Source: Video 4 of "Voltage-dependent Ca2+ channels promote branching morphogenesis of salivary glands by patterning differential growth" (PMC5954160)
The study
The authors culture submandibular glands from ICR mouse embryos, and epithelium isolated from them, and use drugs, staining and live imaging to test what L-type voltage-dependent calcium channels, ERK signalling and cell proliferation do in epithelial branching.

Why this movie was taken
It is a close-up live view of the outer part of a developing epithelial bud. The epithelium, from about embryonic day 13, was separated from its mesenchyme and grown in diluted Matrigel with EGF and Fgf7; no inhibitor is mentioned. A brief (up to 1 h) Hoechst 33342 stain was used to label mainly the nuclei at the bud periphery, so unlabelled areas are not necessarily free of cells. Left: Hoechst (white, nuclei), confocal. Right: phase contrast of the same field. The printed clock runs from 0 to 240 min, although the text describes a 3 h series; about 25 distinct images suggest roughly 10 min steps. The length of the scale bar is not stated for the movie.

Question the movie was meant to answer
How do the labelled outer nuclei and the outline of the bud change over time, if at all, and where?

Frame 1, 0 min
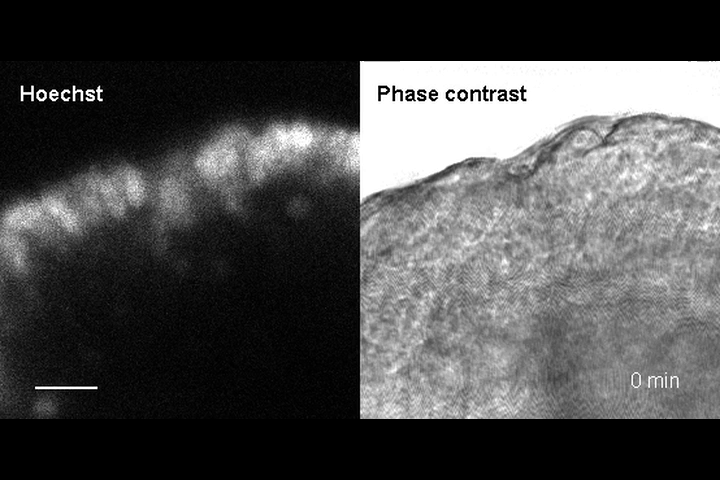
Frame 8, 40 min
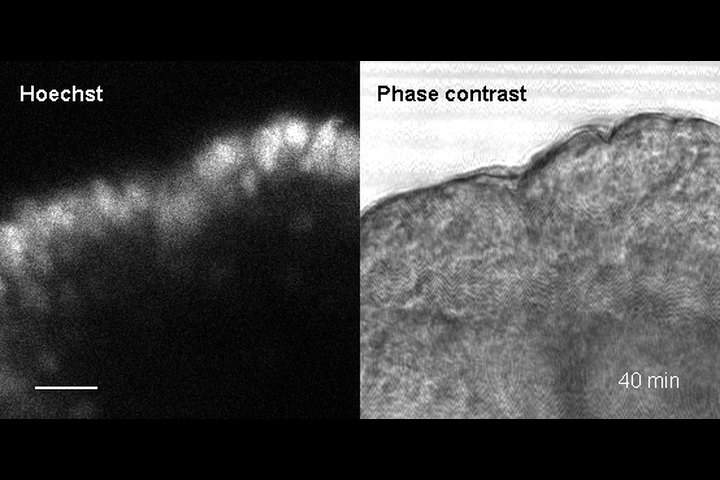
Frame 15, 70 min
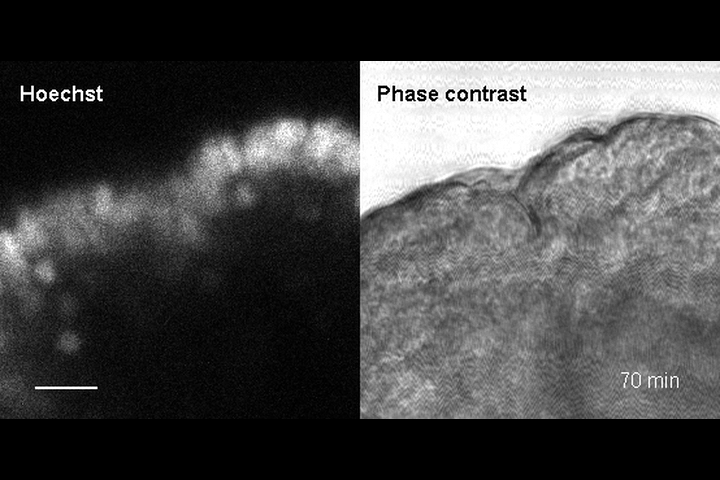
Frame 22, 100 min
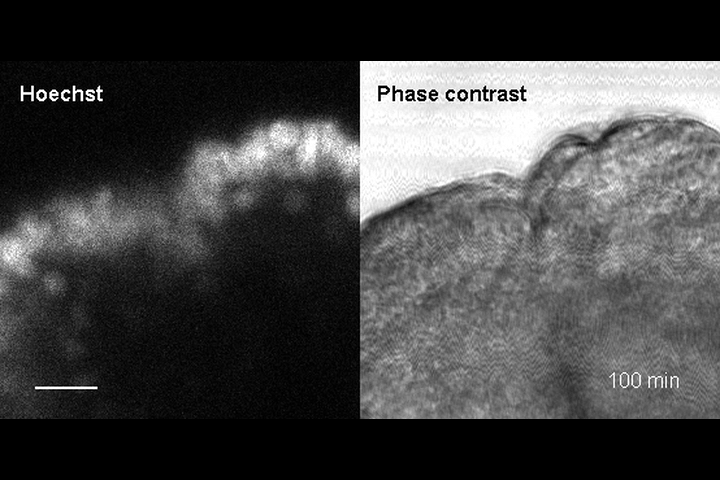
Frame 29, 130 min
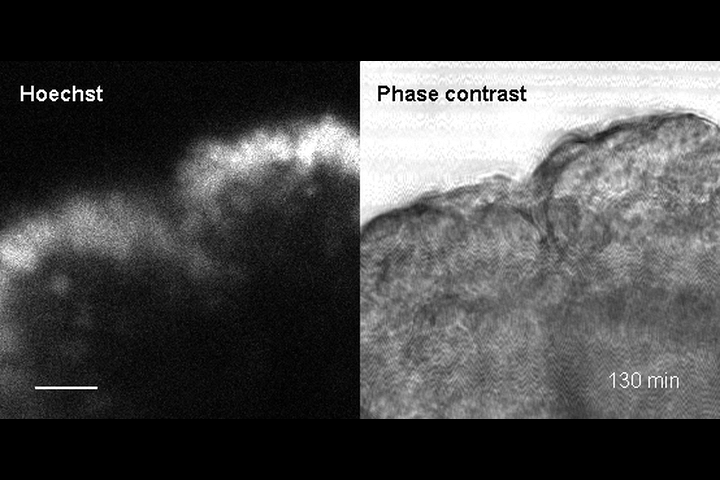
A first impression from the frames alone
A nucleus leaves the inner edge of the outer layer directly under the transient notch. Seen: if the two panels share one field, the notch lies over a gap between two outer nuclei. A small nucleus sits at the inner end of that gap from about 20 min. It is slim at 30-60 min, then rounder and clear of the layer at 70-80 min, and stays roughly under the notch until it fades near 110-120 min. The notch relaxes at 70 min, sharpens again by 100 min and flattens by 130 min. Inference: the notch may be a dimple over one cell pulling inward through the layer rather than a failed cleft, which would explain its different fate from the dip. The notes describe the nucleus and the notch but do not link them. In other work on salivary buds, surface cells dive inward to divide and reinsert; no division is visible here.

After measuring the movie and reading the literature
A small nucleus drifts inward beneath a notch
In one growing mouse salivary bud, a small DNA-stained body separated from the inner edge of the outer cell layer beneath a shallow surface notch, but the notch was already there before the body could be told apart and did not deepen as it moved inward, so this single movie does not show that a departing cell made the notch.

The deciding test, a 3D track with membranes, cannot be run on this movie. What follows rests on one body under one notch.

The first reader proposed that a nucleus leaves the outer layer of a salivary bud directly beneath a transient surface notch, and perhaps pulls it in. Much of the sighting holds. The panels share a field in the plane. The notch lies near the main gap between outer nuclei. A small Hoechst-positive body is at the inner end of that gap by 20-30 min, slim at 40-60 min and rounder at 70 min. From 20 to 70 min its depth goes from 43 to 58 px while the inner edge of the layer does not move inward. It stays a mean 3 px from the notch as both drift left and fades near 110 min. The claimed relaxing at 70 and sharpening by 100 min is not measurable; flattening by 130 min is.

The causal reading is not supported. The notch is present at 0-10 min, before the body is resolved, and does not deepen as the body moves. Its outline indentation is largest at the start, though the dark crease itself is about as deep until 120 min, so I claim only that the notch came first as an image feature. Phase contrast at 0-30 min shows two edges crossing and running into the tissue, suggesting a groove across more than one cell (inference). Two of two followed inner bodies in the left lobe have no notch above them, but they are deep and were not seen leaving. Kinks generally lie near gaps, 16 of 21 readings against half by chance, so alignment alone is weak evidence.

Against my reading: a peak as strong as the body sits at the inner edge of the layer at 0 min, so the cell may have started earlier; and a deep inner spot also has a faint kink above it. Surface contact, division, death and return are all untested. If the 10 um bar applies, the body is only 2-3 um wide, small for a nucleus. Focus shifts probably contribute.

The source paper reports inward movement of peripheral nuclei at the lasting cleft, describes transient dimples and draws clefts as layer infolding; it does not track this body. Regressing clefts are recognised elsewhere. No other movie can test the link. I judge this a known kind of transient dimple with a coincident inner nucleus; a cell-pulled notch remains possible, about 10%. Mosaic membrane labels in 3D at 1-2 min steps would decide.

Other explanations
(1) One cell leaving the layer pulls in the surface (first reader): about 10%. For: alignment, co-drift, slim then rounder shape, possible earlier position in the layer at 0 min. Against: notch already present, no deepening with movement, crossing edges. Mechanism untested. 
(2) Cell moving inward before division, with later return: about 10%. For: rounding at 70 min, reported for buds in the first reader's lead. Against: no division, pair or return seen; body fades at 110 min. 
(3) Dying cell or nuclear fragment: about 12%. For: 2-3 um at the published scale, compact, fades; similar spots elsewhere. Against: no fragmentation resolved, dimmer than the outer layer, scale uncertain, no death marker. 
(4) Focus or z drift as the sole cause: about 8%. For: body unresolved at 0-10 min and faint at 110 min as a new spot appears at (213,207). Against: smooth change in depth over 20-70 min; a layer-sharpness index varies little (0.44-0.49), though it is a blunt measure.

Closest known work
Nearest opened: PMC5954160 (source): inward movement of peripheral nuclei at the cleft, and transient dimples from flexion of the outer layer. Same: both halves of the finding as kinds of event. Different: this notch and body are not treated together. 
PMC3836695 (opened passages): submandibular cleft model with 'failed' clefts that did not stabilize and regressed; same fate as this notch, no single nucleus leaving. 
PMC4760680 (opened passages): restates mitosis-associated dispersal in ureteric bud, one daughter moving via the lumen 1-3 cells away; other organ, needs division. 
PMC5702049 (listing only): interkinetic nuclear migration in intestinal organoids. 
From memory and the first reader, not found by search: salivary surface cells that move inward to divide and reinsert. 
Left as new: only the coincidence of one notch with one inward-moving body, n=1.

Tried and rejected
Outline hull with a dark threshold failed. Minimum-cost crease tracing skipped the notch at 20, 30 min and late frames; a threshold-component measure replaced it, but it reaches 28-29 px at 10 and 30 min by including the crossing edge. My earlier statement that the notch is deepest at 0-10 min is narrowed to the outline only. The earlier correlations included the mistraced points and were redone. Gaussian fits at 20-30 and after 110 min give unstable widths. A left-lobe control was spoiled by the printed label and redone. Inner spots at 140-240 min on the right were considered as a second case; identity could not be followed. Other inner spots found at 20-100 min on this lobe: a deep, nearly stationary one at x 296-313 (83-106 px deep) under a faint kink of 0.9-2.8 px, which goes against a clean no-notch control; and several at x 208-230 with no kink (0 or less), in the sloping cleft flank and not tracked.

